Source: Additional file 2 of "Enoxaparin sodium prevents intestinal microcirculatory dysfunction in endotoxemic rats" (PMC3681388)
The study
The authors give anaesthetised male Wistar rats intravenous lipopolysaccharide (LPS) to induce endotoxemia, with or without the anticoagulant enoxaparin, and examine small-vessel blood flow in an exteriorised segment of terminal ileum (mucosa, muscle and Peyer's patch).

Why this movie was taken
It is the intestinal muscle example from the sham-operated group, which had the surgery and 5% dextrose but no LPS or enoxaparin. It was filmed at 240 min of the protocol with a handheld-type sidestream dark-field (SDF) video microscope. There is no dye or label: green light is absorbed by haemoglobin, so vessels containing red blood cells look dark on a pale background. Superficial capillaries and venules can be seen; the study counts vessels under 20 µm as small. Single greyscale panel with black side borders; no clock or scale bar. Sequences were stored as 10 s recordings, but the duration and frame interval of this file are not stated.

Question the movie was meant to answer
In a sham-operated rat, what is the blood flow like in the small vessels of the intestinal muscle, and does it vary between vessels or over time?

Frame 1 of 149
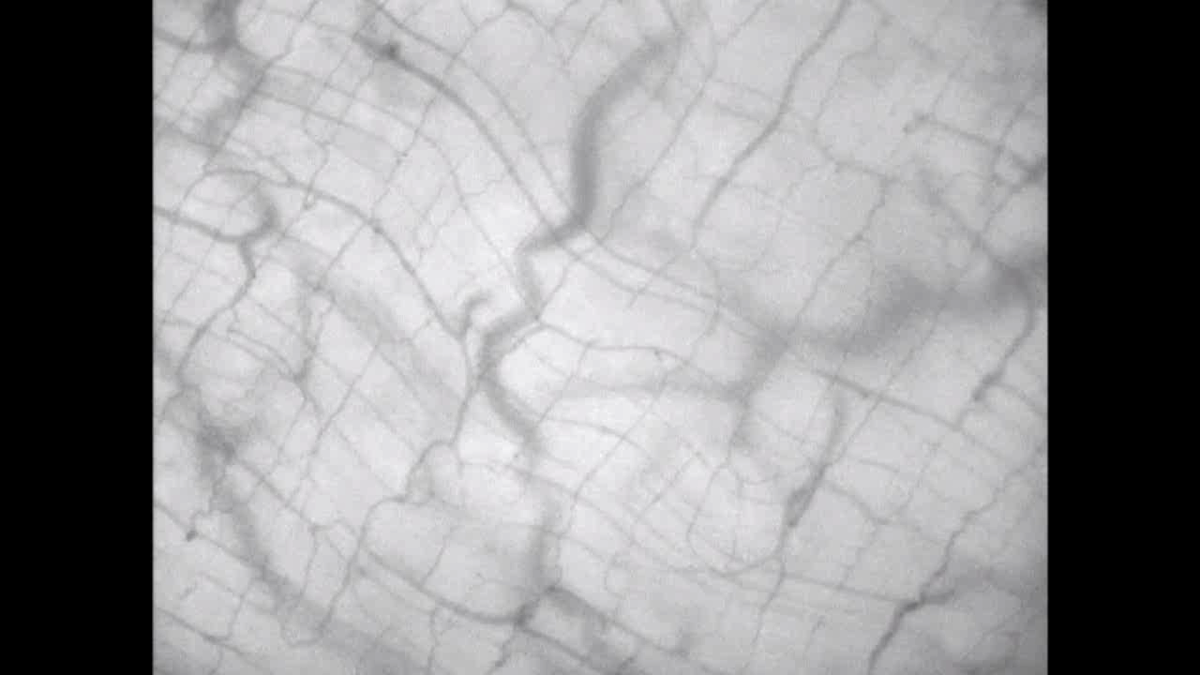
The muscle coat of the ileum is supplied by a capillary lattice that delivers oxygen to two smooth-muscle layers, outer longitudinal and inner circular, whose contractions mix and propel gut contents. Muscle capillaries generally run alongside the fibres, so the two sets of fine, nearly straight vessels crossing at steep angles probably follow these two layers, with short cross-links joining them. Capillary blood must collect in wider vessels, and the winding one through the centre may be a collecting venule. But one image gives no flow direction, and the fine capillaries that meet it could either join it or pass over it. The broad, blurred trunks are probably larger vessels deeper in the wall, toward the submucosa.

Arteriolar tone, driving pressure and the way red cells divide at branches normally set each capillary's supply. Endotoxemia can disturb this through leukocyte adhesion, endothelial injury and microthrombi; this sham animal, four hours into the protocol without LPS, provides the baseline.

At this moment the network is widely filled with red cells: haemoglobin outlines fine capillaries across nearly the whole field, with no obvious large unperfused patch or haemorrhage. Some capillaries look fainter or broken, perhaps from sparser red cells or greater depth. Filling does not prove flow, since stalled cells also absorb light; later frames must show whether cells move.

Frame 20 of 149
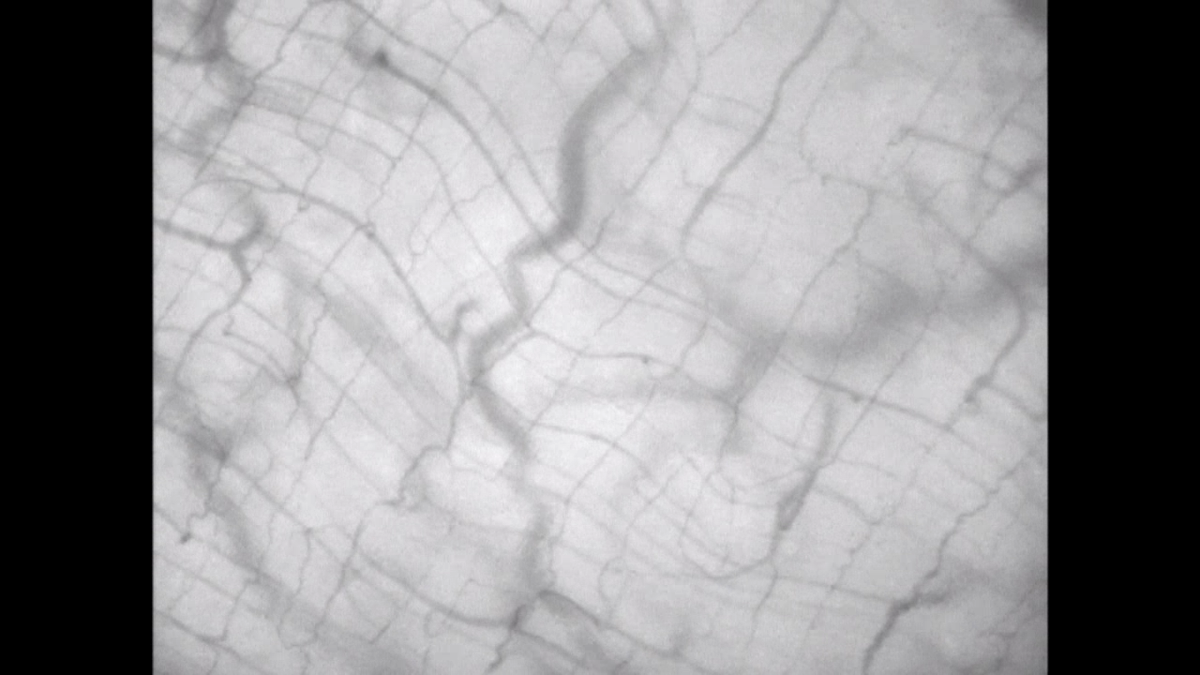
Red cells are flowing through the muscle capillaries, in single file with pale plasma gaps between the columns. Once the wall's own motion is discounted, these gaps travel along the vessels. In the long capillary lying along the edge of the broad, blurred vessel between the central and kinked vessels, one gap passes during frames 1-5 and another around frames 10-14, both heading for the kinked vessel. Two more run at about frames 13-23 along the capillary that climbs beside the upper central vessel on the trunk side, away from its bend.

Speed differs between neighbours. Gaps in the first capillary advance about 75-80 µm per frame, if the picture spans the usual SDF width of about 0.9 mm (PMC12765483), and those in several other capillaries about 40-45 µm. Differences in driving pressure, vessel length and resistance would produce such a spread in a normal network. Some of the fading of fine capillaries is therefore real: a stretch pales while plasma passes, then darkens as cells follow.

The same capillaries and the central venule-like vessel persist without a clear calibre change. The wall drifts, with a quick jolt near frames 15-17; breathing is one possible cause, and no distinct contraction is visible.

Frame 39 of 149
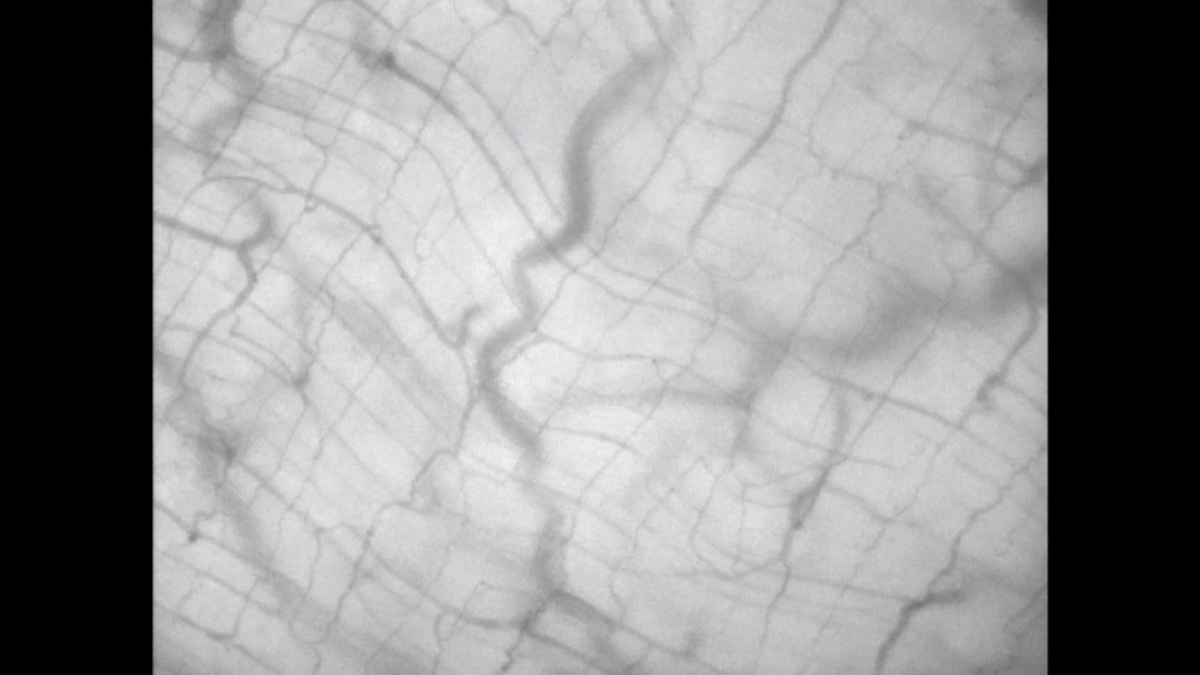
Flow through the muscle network continues in the same directions. A plasma gap runs down the diagonal capillary toward the kinked vessel at about frames 28-32, and another along the capillary beside the upper central vessel at about 32-36. From about frame 33 a third travels up the straight, thicker vessel that leaves the central vessel's upper bend, toward the dark spot at its far end. It covers only about 20 µm per frame on the same assumed scale, roughly a quarter of the pace in the diagonal capillary. Slow and fast vessels thus lie side by side, and nothing suggests that either has stalled.

Momentary fading along such thin capillaries is therefore partly uneven red-cell spacing, because the pale stretches do travel. The blurred deeper vessel beside the central one also strengthens and weakens, but over its whole length at once, so small focus shifts are likelier there.

No vessel clearly opens, closes or changes calibre, which fits steady arteriolar supply. The wall moves mainly gradually, with another jolt near frames 30-33, about 16 frames after the first. Two similar jolts suggest breathing, though the lattice shows no bunching that would mark a contraction.

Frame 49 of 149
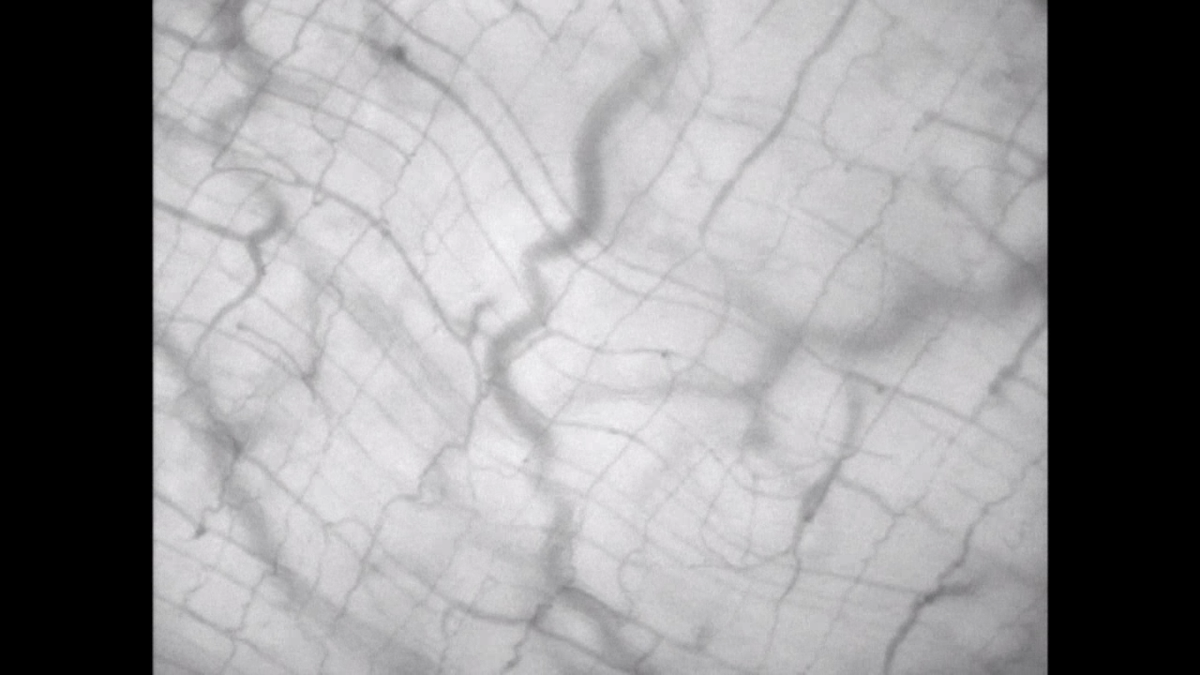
Red cells keep moving through both crossing sets of muscle capillaries. Plasma gaps pass down the diagonal capillary at about frames 41-45, along a fine capillary near the trunk at about 44-50, and up the slow straight vessel from the central vessel's bend, where a second gap follows the first from about frame 43. Beyond the dark junction beside the kinked vessel, a fine capillary carries a run of gaps toward the junction at about 20 µm per frame on the assumed scale. Each vessel keeps its direction and, as far as can be measured, its pace, as expected if arteriolar supply and venous pressure are steady. Cross-links probably give red cells alternative routes, but no rerouting is seen.

Several fine capillaries, including those beside the deeper trunk, are sharper by the end of the interval. They lie on paths already visible, and their neighbours sharpen too, so a small change in focal depth explains this better than newly recruited capillaries.

The wall drifts gradually, then shifts faster around frames 46-50. This third jolt again comes about 17 frames after the last, a rhythm that fits breathing better than a local contraction, which should crowd the capillaries together.

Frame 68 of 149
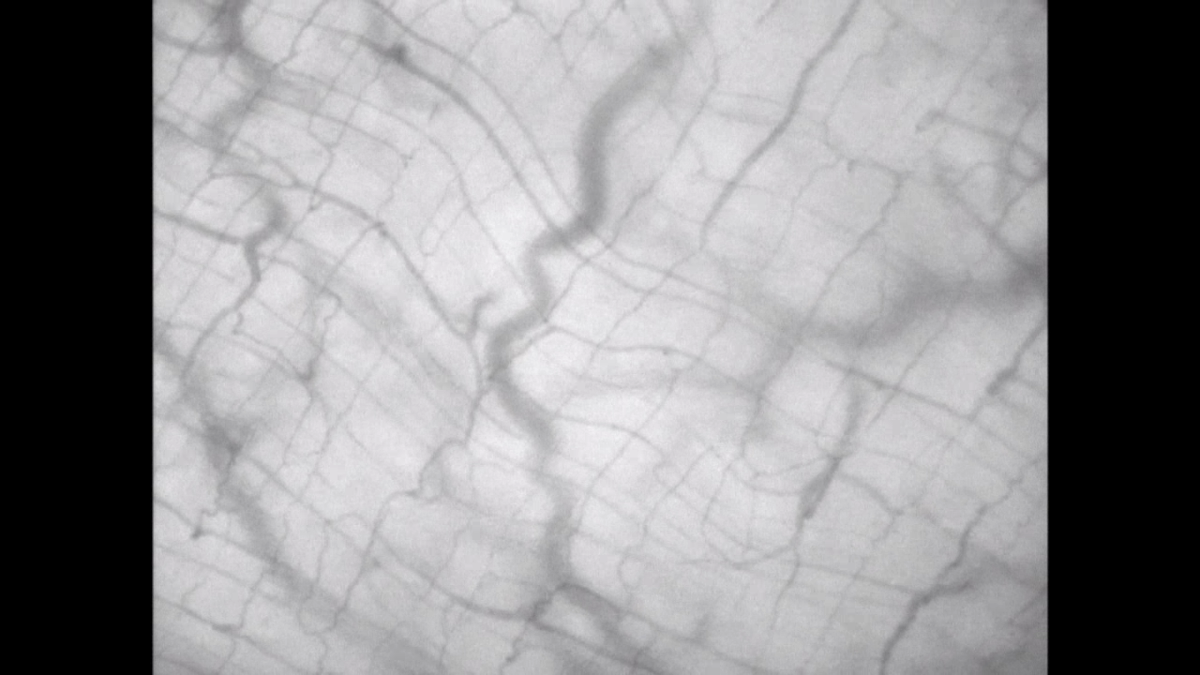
The clearest flow event so far passes along the diagonal capillary: a long plasma gap sweeps toward the kinked vessel at about frames 61-65, and a dense column of red cells follows and reaches that vessel's bend by about frames 66-67. The capillary therefore almost vanishes and then darkens within a few frames. This is uneven delivery of red cells to a capillary that stays open, probably because cells divided unequally at a branch upstream. The kinked vessel receives this stream, so it is probably a collecting venule. On the trunk side, three gaps follow one another at about 25 µm per frame on the assumed scale, down a small vessel toward a dark node, at about a third of the diagonal capillary's pace.

The deeper trunk loses definition by the end while fine capillaries lying over and around it become easier to trace. If the trunk were emptying, it should pale or narrow with its outline still sharp, so the focal plane probably shifted toward the superficial muscle.

The central vessel and its tributaries keep their width. The wall shifts back and forth, with another jolt near frames 65-68, without the mesh bunching, so passive, probably respiratory, motion remains likelier than contraction.

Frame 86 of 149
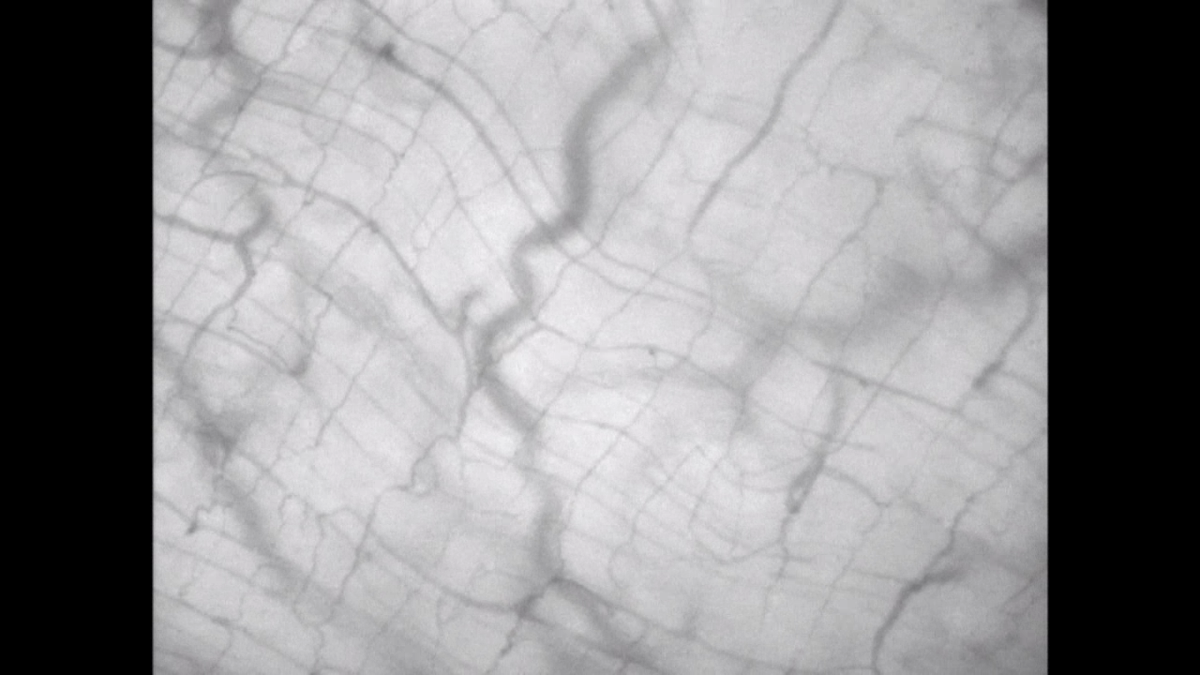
A plasma gap shows where one stream goes. It moves along a fine capillary on the trunk side of the central vessel from about frame 72, meets that vessel at its upper bend near frame 76, and carries on as an intact gap up the straight vessel beyond, nearing the dark spot by frame 86. The capillary probably passes over the central vessel, because a gap entering a wider stream should be dispersed. Its pace falls by about half, from about 40 to 20 µm per frame on the assumed scale, where the path becomes the thicker straight vessel. A wider lumen would slow the same flow, although cells leaving at a branch could contribute. The parallel fine capillary beside it carries a gap across the bend at about frames 70-80 without slowing.

Fine capillaries in this region therefore fade and return partly because plasma is passing. The deep trunk, by contrast, becomes more diffuse without any travelling front, again fitting a more superficial focal plane.

The central vessel keeps its calibre. The wall drifts slowly, then jolts near frames 84-86, keeping the roughly 17-frame rhythm. Spacing across the trunk side shortens by about 2%, from slight stretch, tilt or weak muscle tone; there is no strong local bunching.

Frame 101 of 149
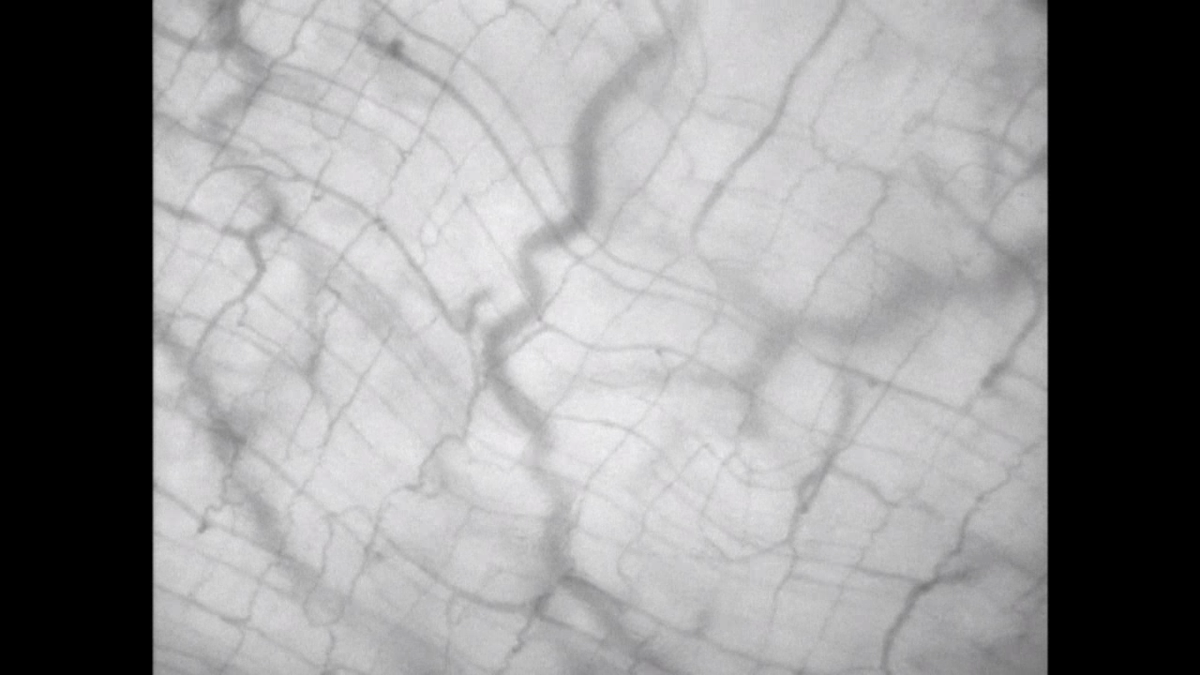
Flow persists in fast and slow vessels alike. A plasma gap followed by a darker column passes down the diagonal capillary at about frames 90-94, and gaps run along a fine capillary near the trunk and toward the dark node at the foot of the central vessel. The network is still being supplied, and the central venule-like vessel shows no clear change in calibre.

The fine capillary beyond the dark junction beside the kinked vessel becomes easier to trace by the end, which might suggest recruitment. But gaps travel along it toward the junction around frames 89-91 and again near 98-99, so it is carrying moving cells during this interval and had done so earlier. Passing plasma explains part of its coming and going. Fine capillaries beside it also gain definition together, so a change of depth or tilt probably adds to this.

The wall shifts back and forth, with the regular jolt returning near frames 98-101. The capillary mesh does not bunch, so breathing still fits best.

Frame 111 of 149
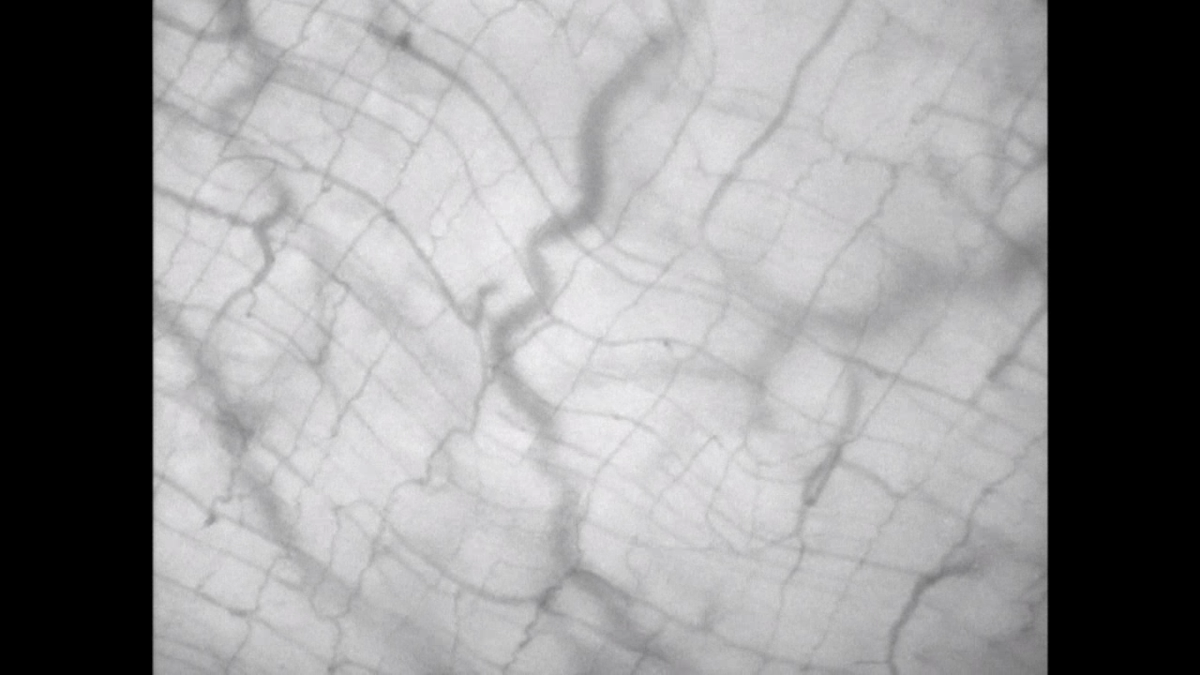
Red cells continue along the same routes and in the same directions. Plasma gaps pass down the diagonal capillary at about frames 106-110, along the parallel capillary that crosses the central vessel's upper bend at about 102-112, and along fine vessels on both sides of the central vessel. The diagonal capillary still runs at about twice the pace of the others, roughly 95 against 45 µm per frame on the assumed scale. A difference that persists through the recording is more likely set by each path's length, width and pressure drop than by a passing disturbance.

The central vessel, its hooked tributary and the kinked vessel hold their calibre, so nothing suggests a change in arteriolar supply or venous outflow. Many fine capillaries look crisper by the end, but the deep trunk does not fade in exchange, so a simple shift to a more superficial focus is not shown here.

The wall jolts near frames 101-102 and then drifts steadily, carrying the lattice nearly as a unit without bunching. Passive motion remains likelier than contraction.

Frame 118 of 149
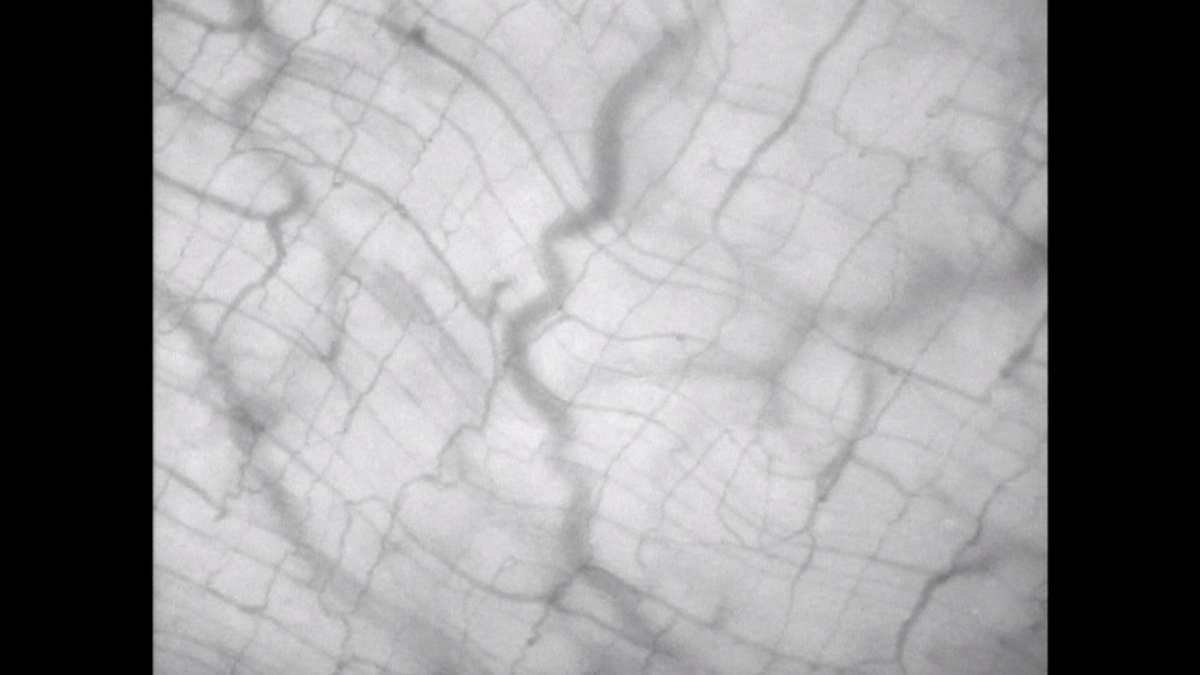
Flow goes on through this short interval: plasma gaps move along several fine capillaries, including the one running toward the dark junction beside the kinked vessel at about frames 113-115. The diagonal capillary shows no clear gap, so its red cells are probably arriving more evenly for now rather than standing still, since it carried a gap only a few frames earlier.

The clearest local change is in the broad, deeper vessel beneath that capillary, which darkens and gains a better outline, mostly toward the end. More red cells in its lumen would absorb more light, so a rise in its haemoglobin content is possible. However, no front of cells enters it, and the deep trunk on the other side of the central vessel also darkens slightly. The focal plane has therefore probably moved a little deeper.

The central vessel, its hooked tributary and the kinked vessel show no clear change in calibre. The wall makes its fastest shift of the recording at about frames 114-118, again about 17 frames after the last jolt. The timing fits breathing, and the lattice does not bunch.

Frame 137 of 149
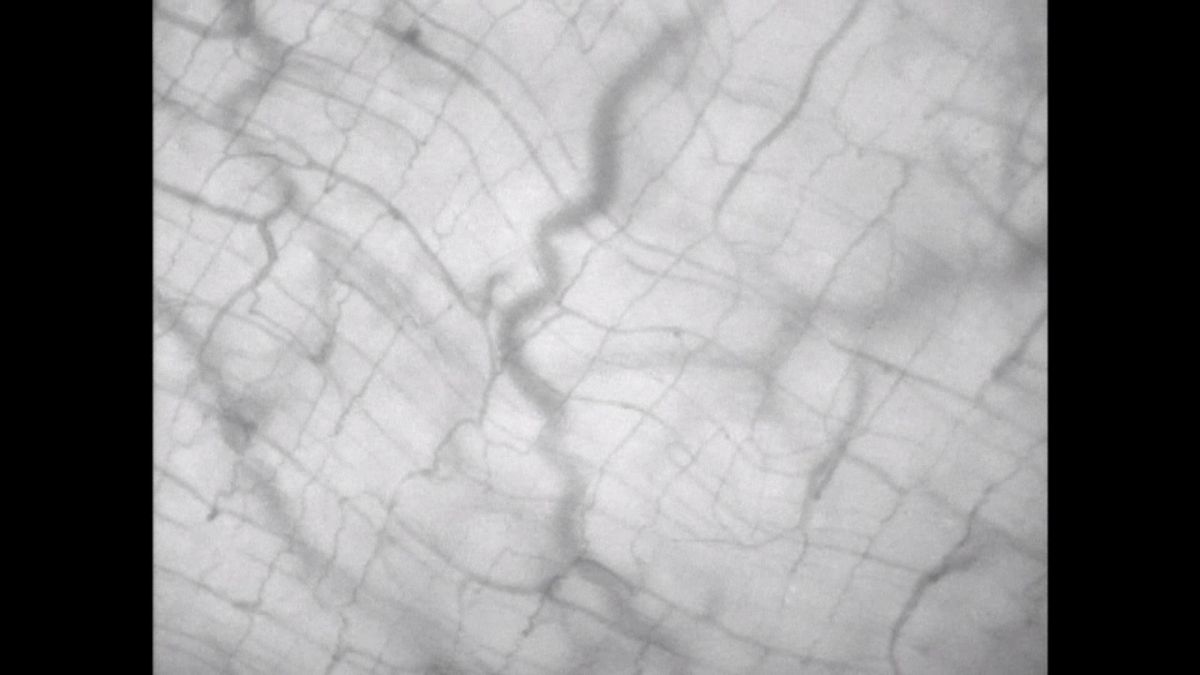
One stream changes its make-up while it keeps flowing. From about frame 126, a run of closely spaced plasma gaps comes along the fine capillary on the trunk side, crosses the central vessel at its upper bend and continues up the straight vessel, which had carried few gaps for the previous 40 frames. They move at about the same pace as before, so fewer red cells are reaching this path without the stream itself slowing. Red cells dividing unevenly at an upstream branch would do this; a local blockage should slow or stop the gaps. The diagonal capillary, in contrast, shows no clear gap until one passes at about frames 133-137.

The darkening of the broad, deeper vessel did not last: its lower stretch pales, partly recovers, then pales again. No front moves along it, and by the end fine capillaries crossing over it are crisp while some on the trunk side are softer. The wall has probably tilted or shifted slightly in depth.

The central vessel, its hooked tributary and the main side branches hold their calibre. The wall moves back and forth, jolting near frames 134-137 on the same rhythm, without bunching.

